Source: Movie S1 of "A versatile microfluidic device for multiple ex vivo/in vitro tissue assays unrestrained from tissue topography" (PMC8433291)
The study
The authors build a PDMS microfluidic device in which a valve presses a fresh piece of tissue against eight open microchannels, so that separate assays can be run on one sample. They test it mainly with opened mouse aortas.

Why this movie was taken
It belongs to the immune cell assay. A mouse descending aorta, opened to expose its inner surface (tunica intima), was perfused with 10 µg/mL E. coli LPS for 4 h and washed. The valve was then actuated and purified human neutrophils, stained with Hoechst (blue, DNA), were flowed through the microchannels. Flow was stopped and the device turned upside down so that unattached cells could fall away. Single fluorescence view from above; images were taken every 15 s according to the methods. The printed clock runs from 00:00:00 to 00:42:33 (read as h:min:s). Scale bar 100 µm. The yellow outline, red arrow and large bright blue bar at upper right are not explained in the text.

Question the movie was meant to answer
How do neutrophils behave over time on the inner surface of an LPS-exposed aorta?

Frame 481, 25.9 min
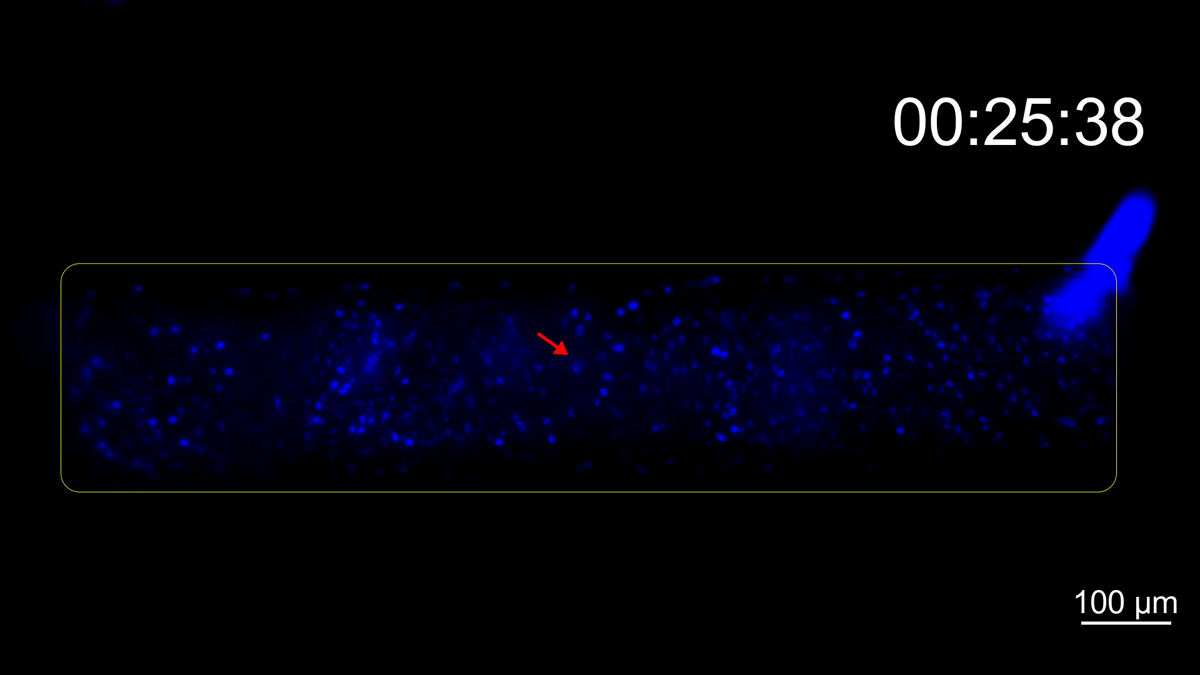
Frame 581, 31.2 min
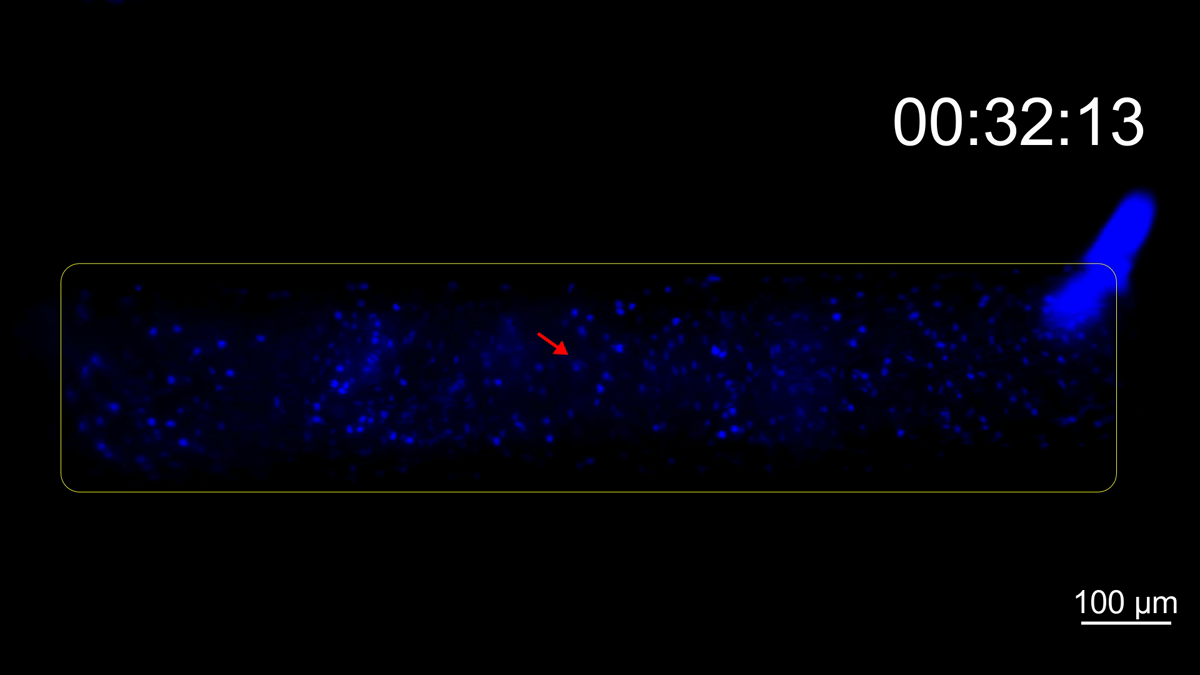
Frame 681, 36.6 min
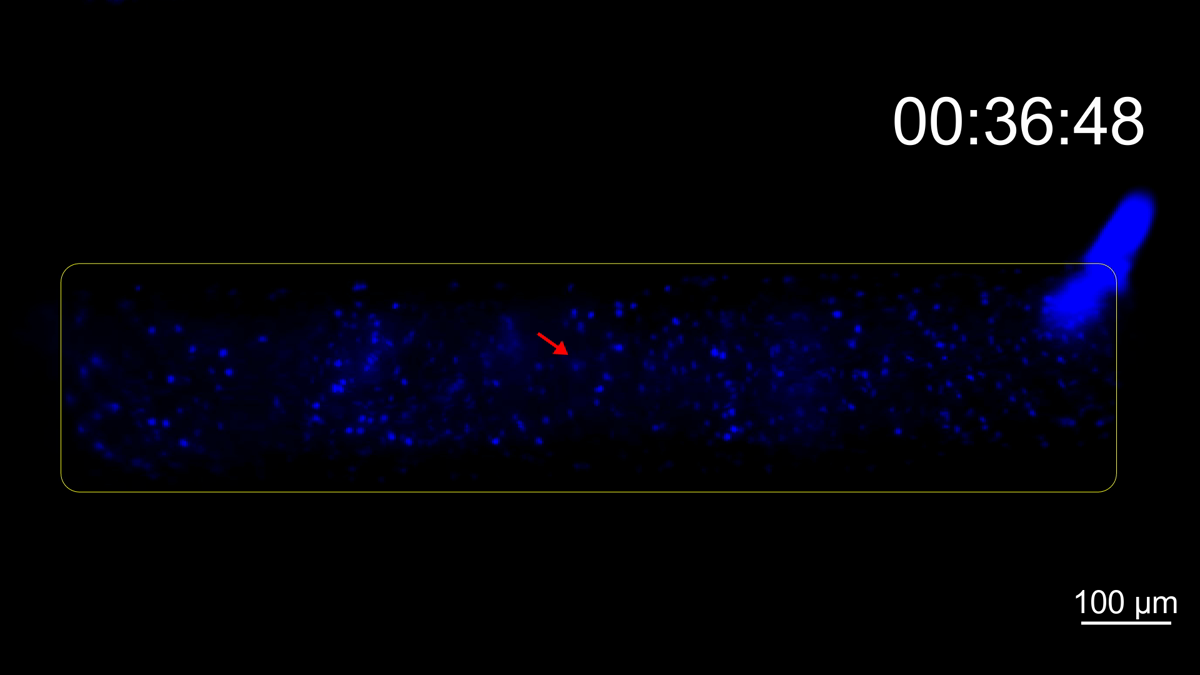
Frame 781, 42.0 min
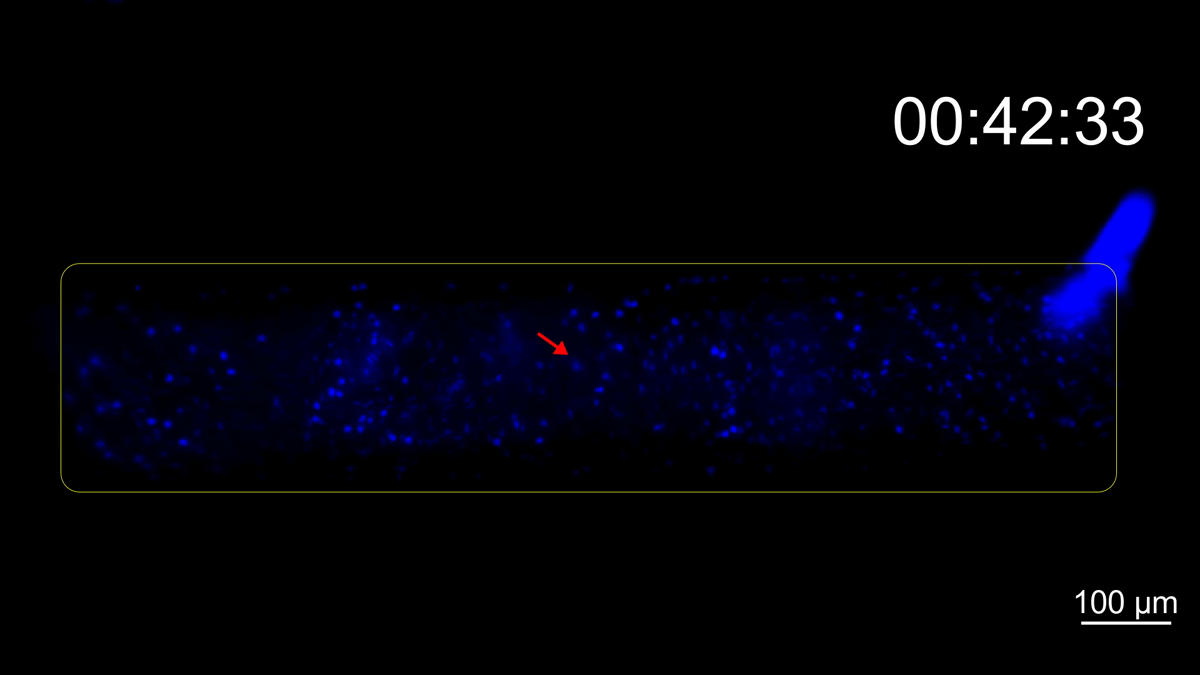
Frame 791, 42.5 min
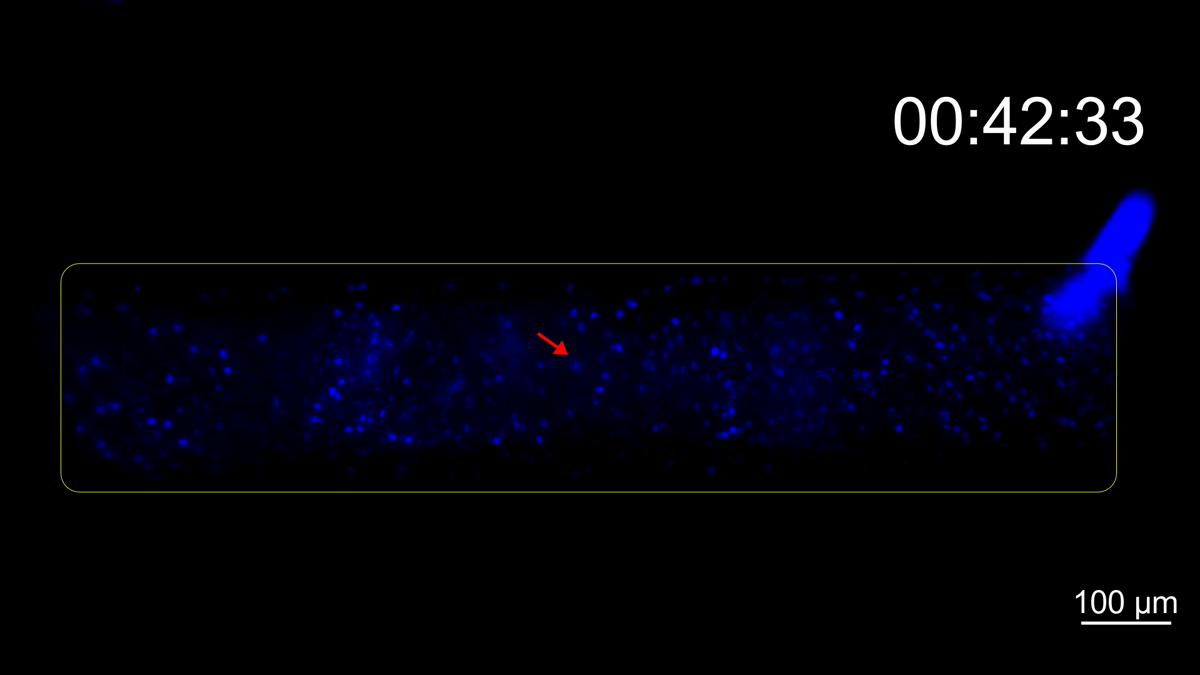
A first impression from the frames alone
The arrowed nucleus stops travelling and then loses about half its signal in place. Seen: this nucleus moves several micrometres early, becomes compact and bright near 21 min on the clock, then fades with little lateral movement to about half its starting signal, while stationary strong nuclei lose only about 15%. Known: transmigrating neutrophils usually stop, squeeze the nucleus and change depth. Inference: the order of crawl, stop and fade is what descent into the wall could look like, and bleaching alone fits poorly. Local focus change, nuclear tilt, dye loss or cell damage remain possible; its earlier dimming reversed.

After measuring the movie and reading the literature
Arrowed neutrophil nucleus stops, then fades in place
One immune cell's nucleus on an inflamed mouse artery shifts about, settles, and then loses roughly half its glow within minutes; it is the only one of 69 bright nuclei to do so, and the authors already show it as a cell entering the vessel wall, which a single flat view cannot prove.

What cannot be tested comes first. Showing that a neutrophil entered the vessel wall needs a z-stack or a stained endothelium, and this movie has neither. There is also no second movie.

The observation itself is real. The arrow points at one human neutrophil nucleus on the inner surface of an LPS-treated mouse aorta. Over 80 distinct images, about 32 s apart, it shuffles about, narrows, fades and widens again. Among 69 bright nuclei it is the only one to combine early movement, narrowing and a strong later fade (1 of 69, cut-offs chosen afterwards). From 20-23 to 28-32 min its peak falls to 59%, while no other bright nucleus falls below 84%. By the end it keeps 48% of its mid-movie peak (next lowest 68%), and three bright neighbours keep 82 to 91%.

Several measurements weaken the story. Its early movement is high (3 of 68 others move more), but the later 'stop' only brings it to an ordinary step size: 39 of 68 others step further at mid-movie. Compared with its own starting integrated signal the loss is not rare, since 29 of 160 nuclei lose more. Its brightness also swung up and down before the fade.

The narrowing need not be a squeezed nucleus. This nucleus is broader than its peers early (3.9 against 2.7 pixels), close to them at mid-movie (2.9 against 2.5) and broad again late (3.6), as if it passed through focus. Yet at nearly equal width it holds 14,094 units early and 7,831 late, so focus alone does not explain the fade. A blur test agrees: blurring to the late peak keeps about 22,000 units in a wide aperture, and the late image has 12,700.

Entry into the wall remains the best single explanation, at about 40%. On an inverted microscope with the device upturned, a descending cell would move away from the objective, and wall tissue could scatter its light; that part is inference. Local focus change, stain loss and nuclear rotation remain open. A mobile cell leaving a constant dim nucleus behind is ruled out: in 8 of 8 early images that place is darker than later.

The event is not new. Fig. 7c shows this cell at 19, 21.5, 26 and 40 min as a neutrophil extravasating, 'revealed by its displacement along the Z-axis'. Figs S9-S11 could not be displayed; their captions concern adhesion counts. Neutrophil crossing is well described in culture, for example PMC3634075. What remains is a caution about one cell: its depth was not measured, and it loses more light than defocus predicts.

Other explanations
1. Local change of focus or surface height on the uneven aorta, without crossing: about 25%. For: reversible swings; broader than its peers both early and late; Fig. 2a shows a folded intima. Against: the fade began before the 26-27 min jump; bright neighbours unaffected; light is lost, not merely spread.
2. Dye loss, nuclear damage or local bleaching: about 20%. For: integral falls at similar width, early versus late. Against: neighbours under the same light keep over 80%; the spot persists and no spreading DNA cloud is seen.
3. Nuclear rotation or lobe rearrangement: about 10%. For: aspect 1.5 at mid, about 1.2 late. Against: rotation alone should not remove integrated widefield light.
4. Partial detachment into the channel: about 4%. For: the paper counts 272 falling to 265 adherent cells. Against: the spot stays within about 4 µm to the end.
5. A mobile cell uncovering a fixed dim nucleus: about 1%. After registration all 8 tested images from 0.4 to 10.0 min are 34-65 grey levels darker than the late image at that place. This excludes a fixed nucleus of constant brightness, not one that brightened.

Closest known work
PMC8433291 (opened), nearest: same cell, same times, same interpretation. Left as new: only the photometry and the comparison with 68 other bright nuclei.
PMC3634075 (opened, passages): human neutrophils crossing TNF-activated HUVEC, scored complete when the whole cell is phase-dark under the endothelium; same process, but cultured cells and a contrast change that locates the cell.
PMC6250837 (opened, passages): review of crawling, nuclear squeezing and transmigration; no brightness assay seen.
PMC6277681 (opened, passages): review including neutrophil recruitment in the aorta; not this assay.
PMC3608600 (opened, passages): neutrophils on endothelial and pericyte layers, 15 s time-lapse.
PMC5423591 (opened, passages): live Hoechst/PI imaging of NETosis; bears on the damage rival, not a match.
PMC7358461 (opened): no match for aorta, time-lapse or Hoechst.

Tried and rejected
Repeated frames as a cause (80 real images used). Global bleaching (population peak falls 14%). Drift jump as trigger (follows fade onset). A constant fixed nucleus uncovered by a departing cell. Pure defocus (blur test; equal width but half the light). Claims dropped or narrowed: 'stops' as a special event (later step size is ordinary); 'compaction' as nuclear squeezing (may be passage through focus); half of the STARTING integral as exceptional (29 of 160 lower).

